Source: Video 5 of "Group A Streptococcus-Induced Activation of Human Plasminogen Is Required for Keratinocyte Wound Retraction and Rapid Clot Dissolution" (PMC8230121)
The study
The authors use live imaging of scratched human keratinocyte layers and of fibrin clots to ask what the skin-trophic Streptococcus pyogenes strain AP53R+S- does at a wound, and what part human plasminogen (hPg) plays. The strain has an hPg-binding surface protein (PAM) and secretes streptokinase, an hPg activator.

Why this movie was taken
It films a clot alone, with no keratinocytes. Human fibrinogen was clotted with thrombin in an optical dish, and the fibrin was labelled with DyLight 488 (green). AP53R+S- bacteria (no fluorescent label described) and 7 µg/mL hPg were added. Two panels: left, greyscale, apparently transmitted light (not labelled); right, green fluorescence, apparently the same field. 60x objective, 37°C, 5% CO2, one image every 10 min for 10 h. Clock in min; scale bars 50 µm. The first usable frame reads 10 min and the last reads 0 min, so the file probably loops.

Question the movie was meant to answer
Does the labelled fibrin change over time with bacteria and hPg present, and if so when, where and how fast?

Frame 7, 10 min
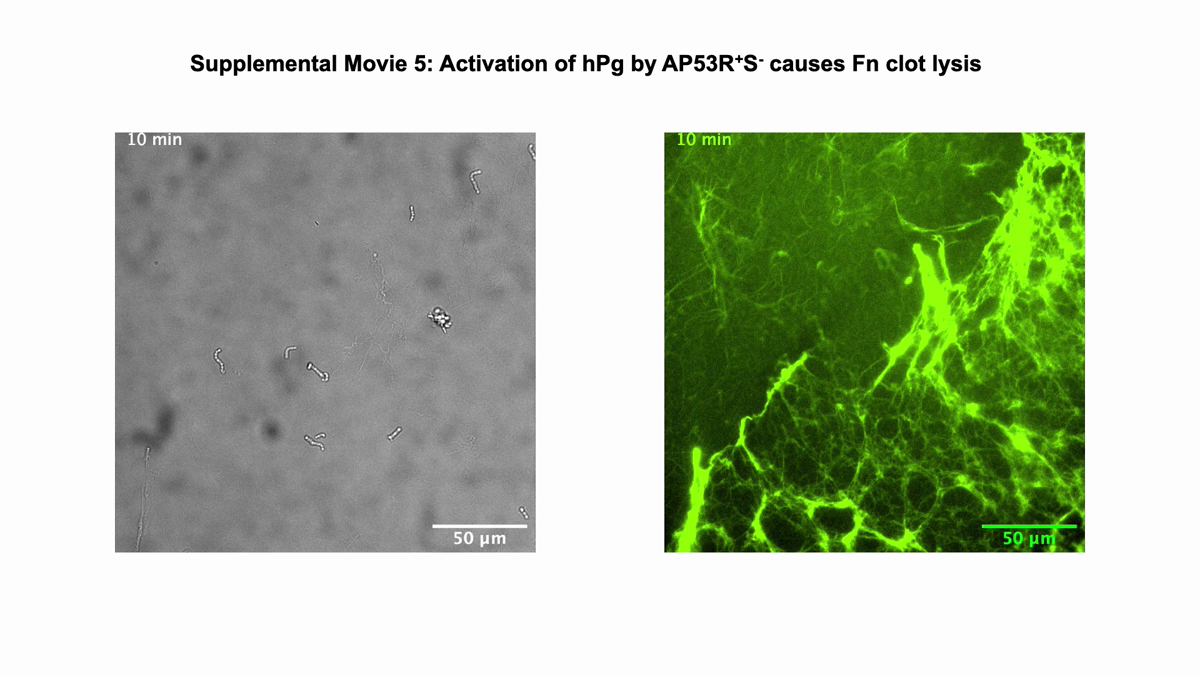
The system is a fibrin clot sharing a dish with bacteria that can turn a human protease precursor against it. Thrombin has cut fibrinogen into fibrin monomers, which assemble into protofibrils and then branching fibres, the scaffold that seals a wound. From other work, streptokinase binds hPg and opens its active site, and the complex then converts more hPg to plasmin, which cleaves fibrin. The streptokinase subtype of PAM-bearing strains such as AP53 does this very slowly alone and much faster when PAM holds hPg on the streptococcal surface (PMC7948469); fibrin's lysines also bind hPg. With no keratinocytes present, the movie asks whether bacteria and hPg suffice to change the fibrin.

At 10 min the clot is still a connected network. Fine fibres enclose open pores, and thick bundles line the border of a fibrin-poor region that keeps sparse, thin strands and a diffuse signal, perhaps out-of-focus or unpolymerised labelled protein. That border is already there, so it may reflect uneven clotting or tearing during preparation; one frame cannot show lysis. The streptococci are few, in short chains plus one clump, scattered over both regions with no clear fibrin gap around them. Fibre loss from here on would be the sign of plasmin at work.

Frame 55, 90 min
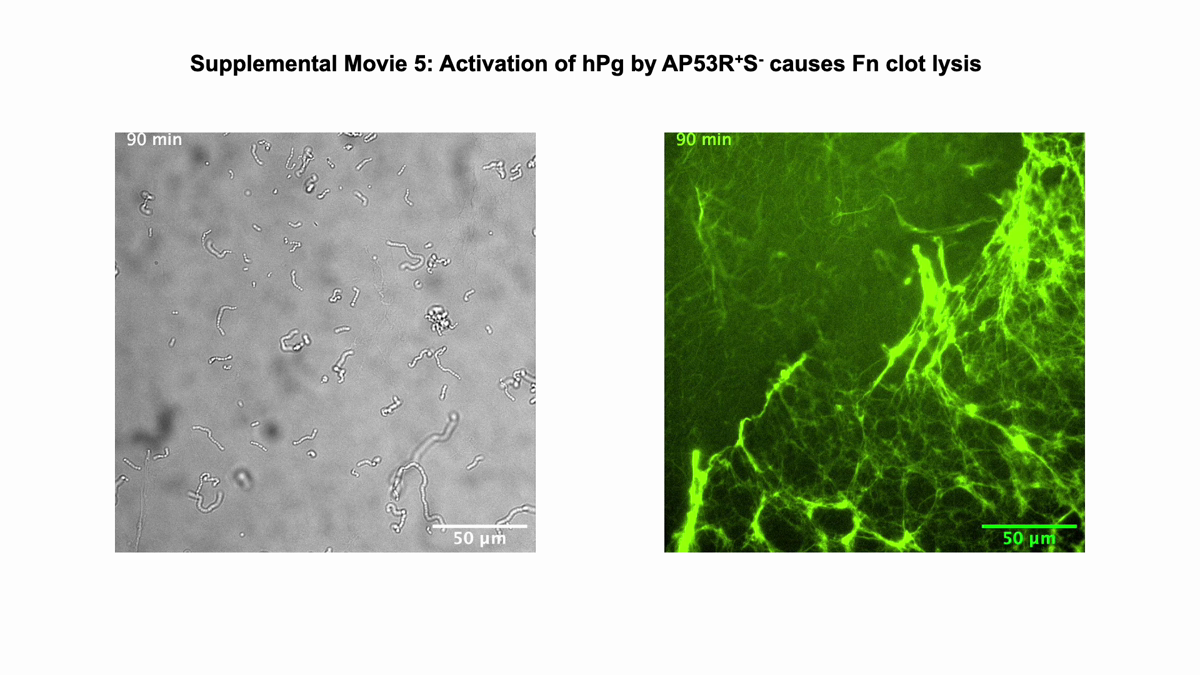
The streptococci are building up while the fibrin scaffold still holds. From about ten chains and a clump, the bacteria rise with only small dips to several dozen chains, some now tens of micrometres long. Streptococci divide along one axis and daughters stay attached, so longer chains point to growth. The gain in number looks too large for division alone at typical doubling times, and most chains change place between time points. This species is non-motile, so chains are probably also drifting and settling into the imaged plane. The clump stays anchored and grows to roughly one and a half times its area, far less than the chains gain.

The fibrin keeps the same bundles, pores and border, with no gaps opening near bacteria. Its thin strands lose about a quarter of their contrast, which bleaching could explain, and the thickest bundles are too bright for the display to show small losses. The largest fibres also stay faintly visible in transmitted light, without relying on the label. The stable border gives no sign of advancing lysis. Plasmin is probably still too scarce while streptokinase accumulates, though early cuts could go unseen: fibres can be nicked, exposing more hPg-binding lysines, before they break.

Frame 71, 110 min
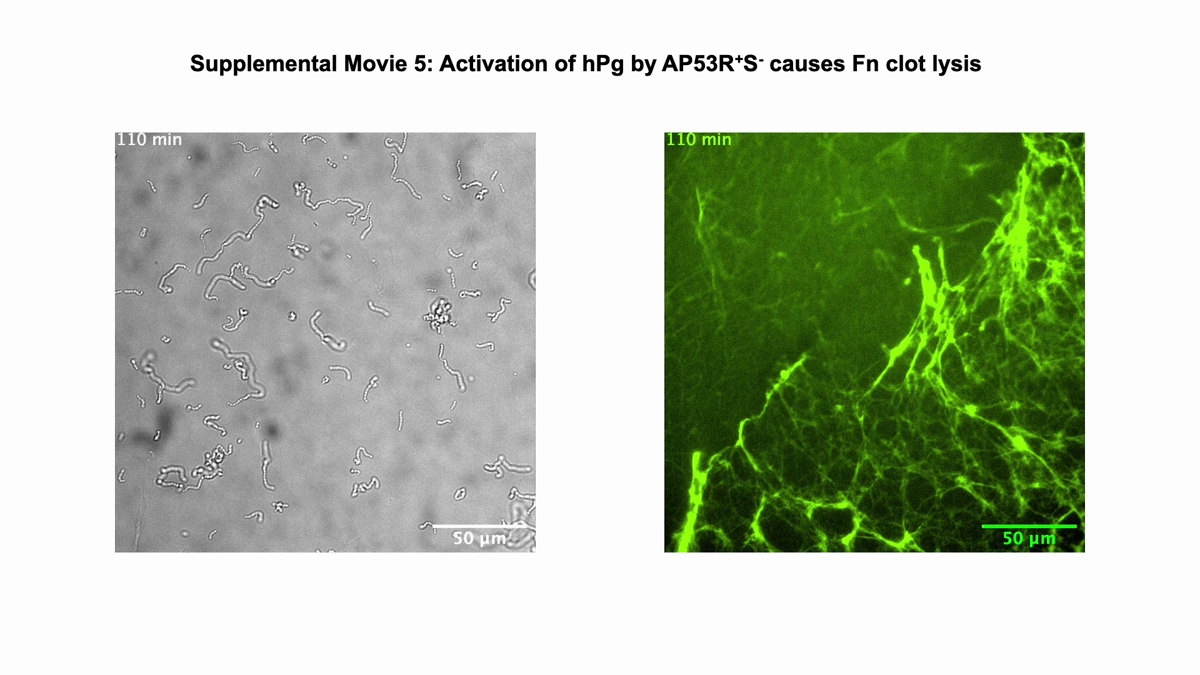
The fibrin is probably starting to give way, in the thinnest strands most clearly but in the bundles too. At 100 min the fine strands are about as distinct as at 90 min; within the next 10 min those in the fibrin-poor region lose roughly a sixth of their contrast, as the haze around them brightens slightly. The finest mesh below the border becomes sparser, and the border bundles and dense fibrin narrow, although they and the large pores keep their places. In transmitted light the thickest strands have also grown faint by 110 min. Plasmin would produce this pattern: a thin fibre has few protofibrils to cut through, and its labelled fragments would diffuse into the fluid. Bleaching alone would not brighten the haze, but a small focus shift could blur thin strands, so this is only a tentative onset. The loss follows no particular chain. Plasmin made on PAM-bearing cells could spread by diffusion, or streptokinase could act on hPg already bound to fibrin.

The streptococci thin out at 100 min, then return with many long chains at 110 min, while the clump stays put. Drift through the imaged plane makes these counts a poor measure of growth.

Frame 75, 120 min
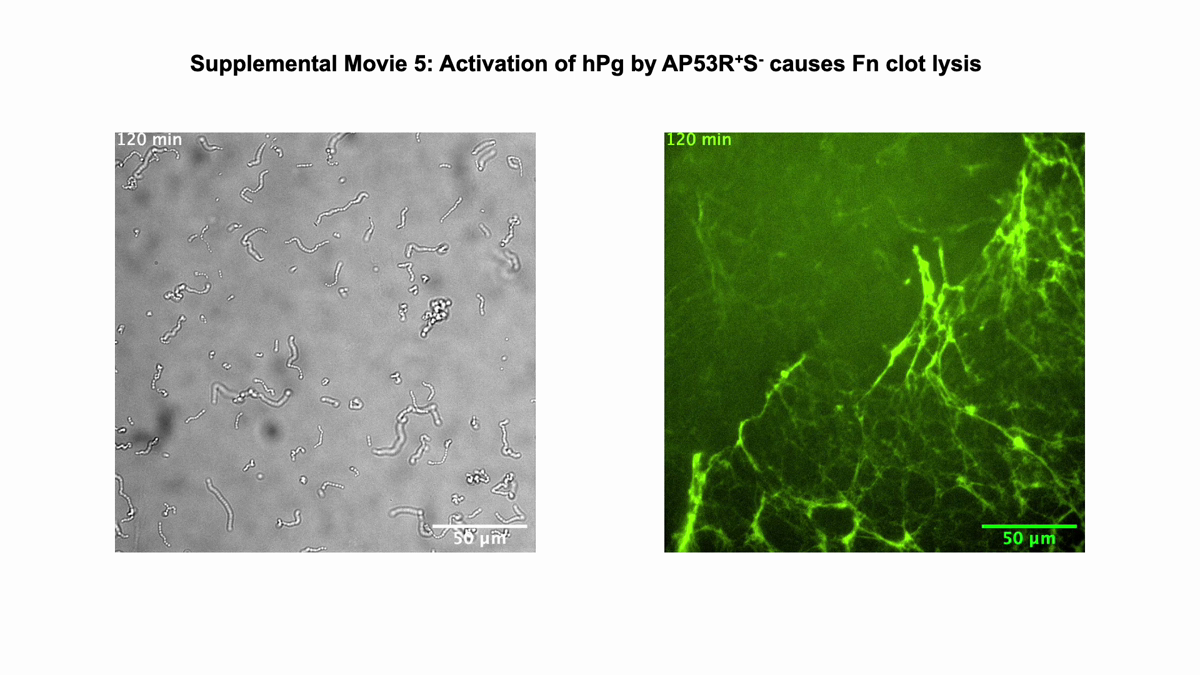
Fibrin breakdown now looks real, and it has deepened in thin strands and bundles alike. Within this one 10-min step, the fine mesh dims by about a third and breaks into fainter pieces, the long strand crossing the fibrin-poor region nearly vanishes, and the dense fibrin at the upper end of the border loses much of its mass. The border bundles narrow but stay sharp and in place, which argues against the focus shift I allowed for at 110 min. Their faint lines in transmitted light have also gone, or nearly so, although the bacteria are still sharp there. The haze over the fibrin-poor region holds or brightens slightly, so bleaching fits poorly, while released, labelled fragments fit well.

The network fades almost everywhere at once, with the fibrin-poor region somewhat ahead but without a moving front or gaps around chains, so plasmin is probably acting throughout the mesh. Its speed may reflect feedback: in other work, partly cut fibrin exposes lysines that bind more hPg. The surviving bundles do not recoil, so they probably remain anchored.

The chains have rearranged again; the clump persists, with a few cells or a short chain now beside it.

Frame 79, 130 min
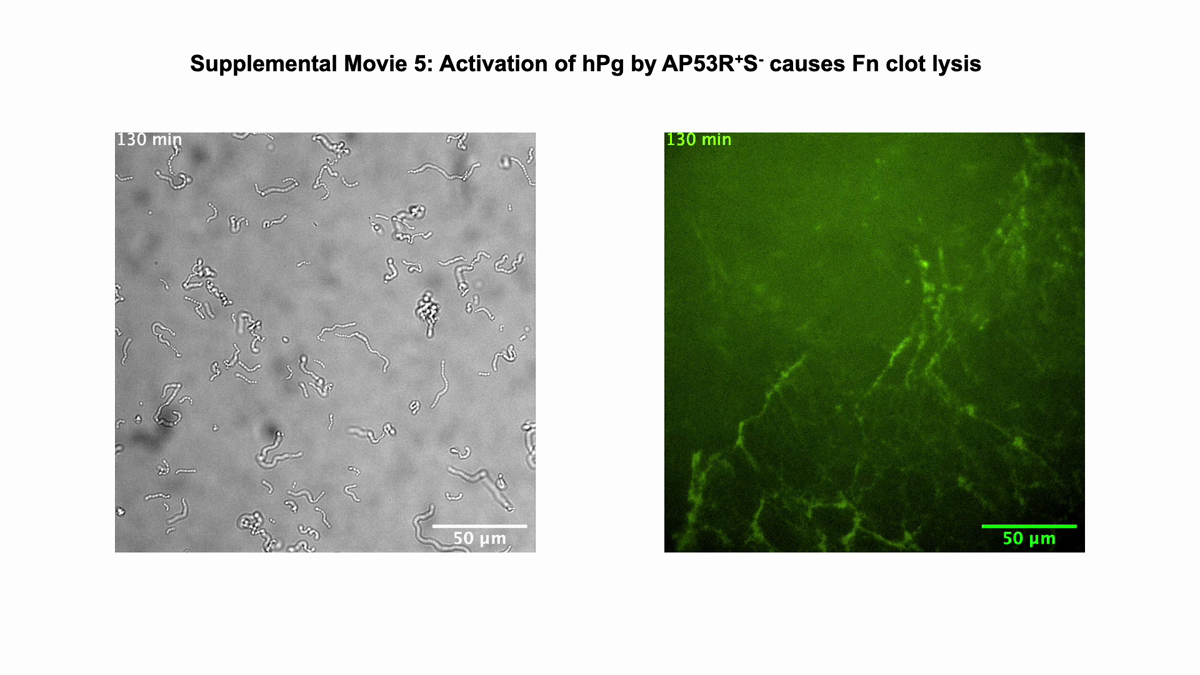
Lysis has accelerated and now reaches the clot's main supports: in 10 min the thick border bundles shrink from solid cables to thin, beaded remnants. The fine mesh fades to a faint web, and the dense fibrin at the upper end of the border is reduced to specks. The haze over the fibrin-poor region dims by only about a tenth while the bundles lose roughly two-thirds of their contrast, so bleaching or dimmer illumination cannot explain the loss.

The beads probably mark stretches where plasmin has not yet cut through every fibre in a bundle, or denser junctions. Thickness alone does not predict survival: the massive central bundles fragment while a slimmer strand further along the border stays nearly continuous, so fibre packing, tension or local plasmin access may matter too. The remnants keep their old positions, suggesting digestion in place rather than detachment or collapse.

The streptococci rearrange again, with more tangled groups beside the persistent clump, but do not line up along the disappearing bundles, so the active enzyme still seems to reach the fibrin by diffusion.

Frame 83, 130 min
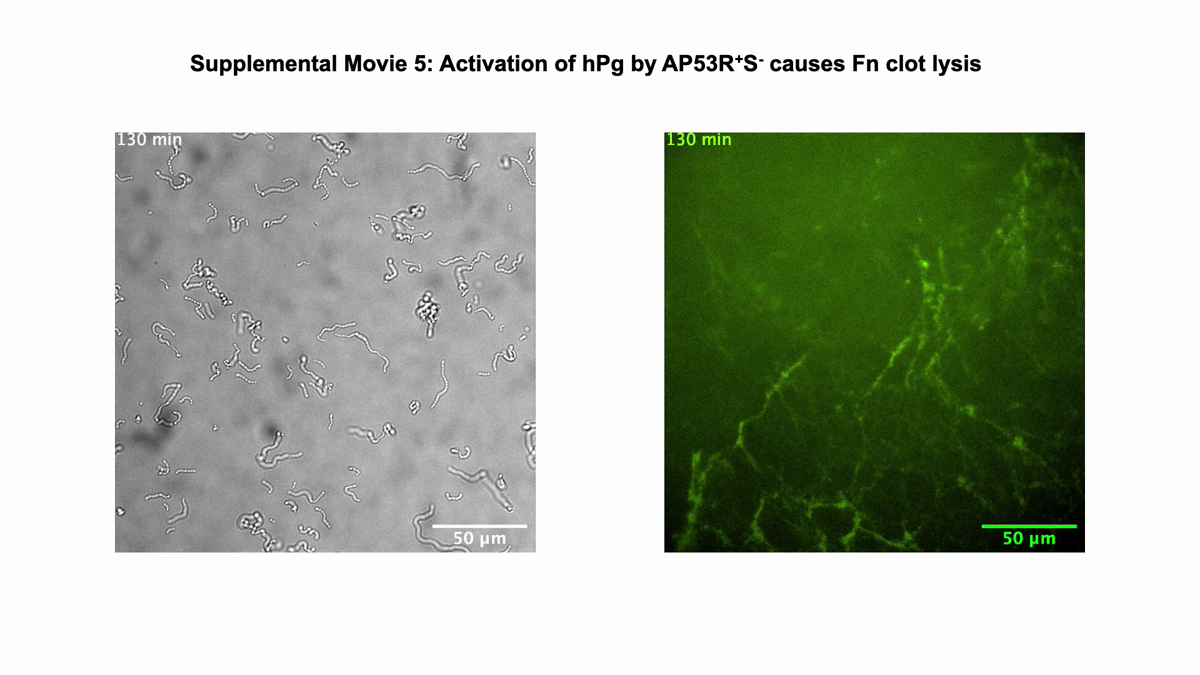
The clot and bacteria show no new change because no biological time has passed: the clock still reads 130 min, and even the loose streptococcal chains, which rearranged at every earlier step, hold exactly the same positions. The unchanged fibrin therefore says nothing about whether plasmin is slowing or running out.

A second look shows how uneven the lysis is at this moment. A faint web still spans the area below the border, and the strands around the large pores farthest from the fibrin-poor region remain mostly connected, while the central border bundles are beaded and broken. The surviving pore walls probably began with more fibrin or have met less active plasmin so far; a single time point cannot separate these.

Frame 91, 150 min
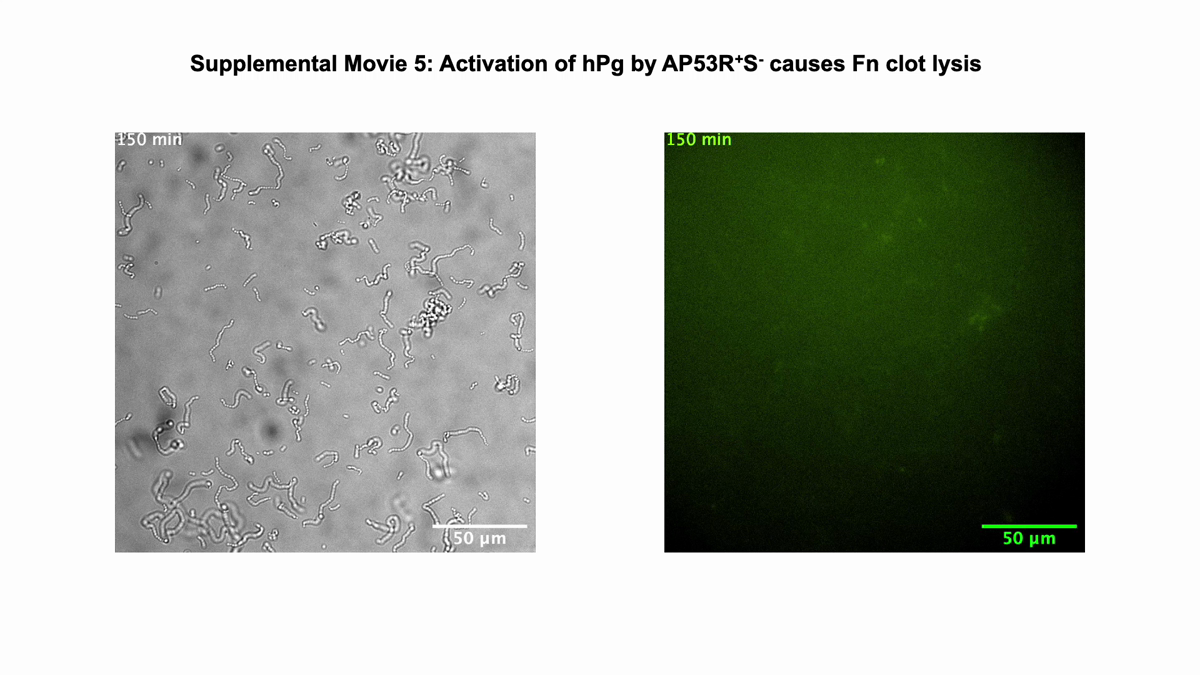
Plasmin activity has now dismantled the clot as a scaffold. By 140 min the border bundles, fine mesh and surviving pore walls are gone except for specks and faint traces, and by 150 min most of those have faded too. The pore walls that outlasted the central bundles were therefore only delayed. After roughly 100 min with the architecture intact, visible lysis took only 20-30 min, as expected if plasmin builds up and its feedback on cut fibrin takes hold. No plasmin inhibitor is listed here to restrain it.

The haze also dims, probably as soluble fragments spread into the medium, though bleaching may contribute. The bacteria stay sharp and a few residual specks stay sharp in place, so focus loss is an unlikely explanation.

One faint patch coincides with the persistent streptococcal clump, and at 150 min several smaller specks lie over other chains and tangles: perhaps fibrin or fragments held among the cells, or bacterial autofluorescence. The clump stays put without the network, so the visible fibres were probably not its only anchor. Elsewhere, chains keep rearranging and larger tangles appear.

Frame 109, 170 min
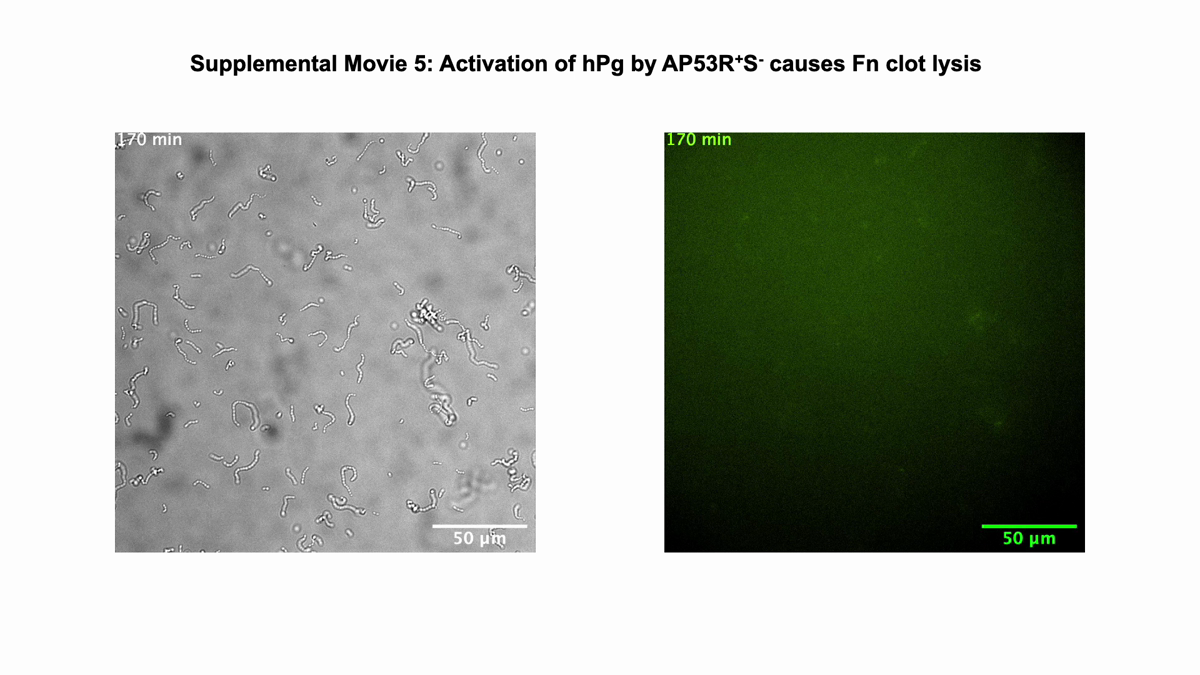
The clot stays dissolved: no network reforms between 150 and 170 min, so plasmin has little visible substrate left and its activity can no longer be read from fibre loss. A few fixed specks persist faintly, perhaps fibrin stuck to the glass. At 160 min a faint streak and a curl appear where there was no such signal, then vanish by 170 min; each lies along a streptococcal chain that is itself present only at that time point, so they are probably fibrin or fragments carried on passing chains. The remaining haze barely changes, as expected if soluble fragments have already mixed through the medium, though background may contribute.

The persistent streptococcal clump stays in place but looks smaller by 170 min, and its fluorescent patch shrinks. A second faint spot now coincides with the far end of a ropy tangle below it. Signal at two aggregates could mean trapped fibrin or fragments, or autofluorescence from stacked cells; most single chains show none. The large tangles seen at 150 min have left, so even big aggregates are mobile, and the lower count does not imply bacterial death.

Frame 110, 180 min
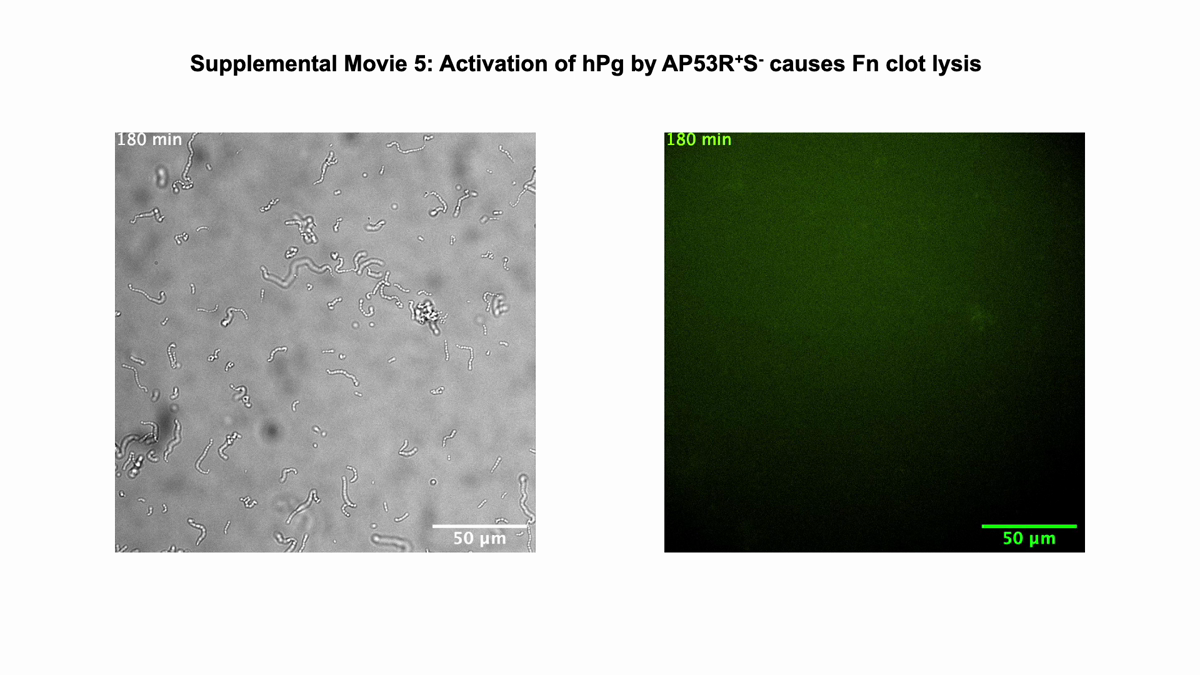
The fibrin network stays dissolved, and the little labelled signal that remains has two kinds of source: specks that stay put and patches that follow the streptococci. At least two specks hold exactly the same places they have kept since lysis, growing fainter, although the chains around them rearrange; they are probably fibrin or debris stuck to the glass. Other specks seen at 170 min lay over or near chains and are lost by 180 min. The far end of the ropy tangle below the persistent clump has left, and its fluorescent spot has gone with it, while a new faint patch appears over a chain group near the upper edge, where there was none at 170 min. The cells may hold fibrin fragments on their surfaces or between them, since many streptococcal M proteins are known to bind fibrinogen, but autofluorescence from stacked cells would travel in the same way.

The persistent clump keeps its place and its weak patch, while most other chains rearrange. The haze dims slightly, through dilution or bleaching, so it says little about continuing plasmin activity.

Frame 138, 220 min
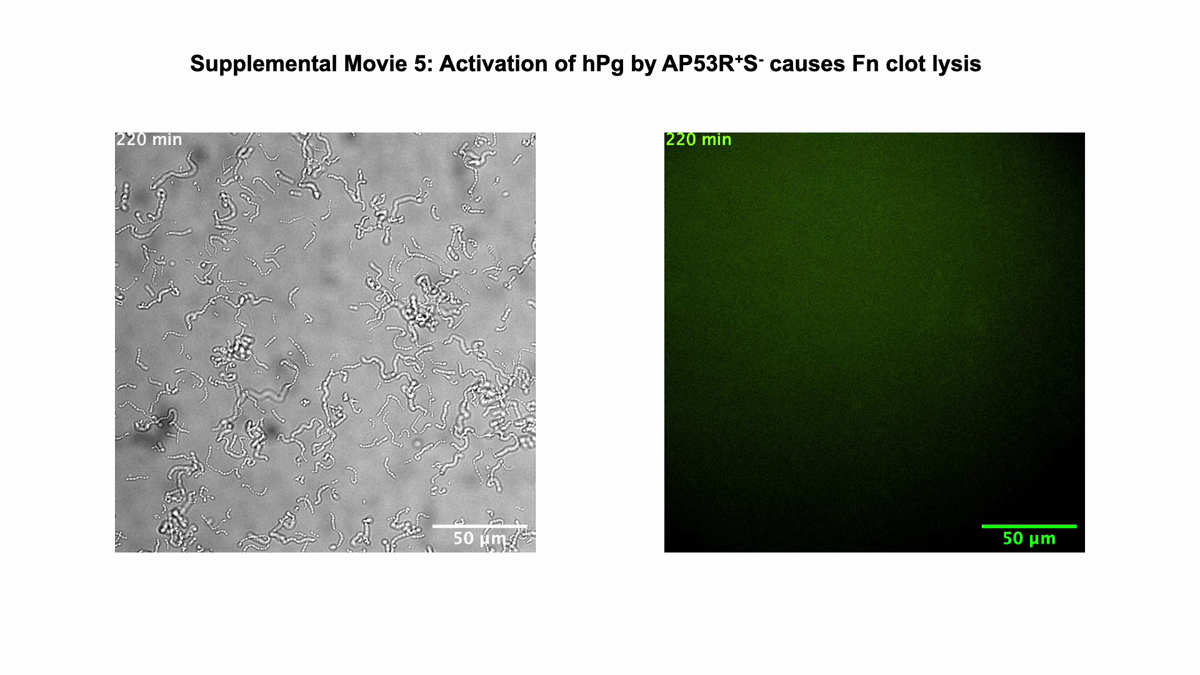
The streptococci are now accumulating and clustering where the clot used to be, and the fibrin network shows no sign of reforming. Chains become more numerous from 190 to 220 min, and dense tangles stand at several sites by the end. A rise sustained over several time points fits growth better than the earlier swings did, though settling into the imaged plane probably still adds cells. The persistent clump changes little until 200 min, then spreads into a larger cluster with radiating chains by 210 min. That is too much for division in 10 min, so it has probably captured passing chains.

The scattered labelled spots are still visible at 190 min, fewer at 200 and 210 min, and almost gone by 220 min, even as cells pile up; the patch at the clump also weakens while the cluster grows. Retained fibrin fragments that plasmin digests further, or that detach or bleach, fit this better than autofluorescence from stacked cells alone. A weak patch still lies over the clump, however, so some autofluorescence remains possible. The haze stays roughly steady, consistent with fragments already mixed in the medium, plus background.

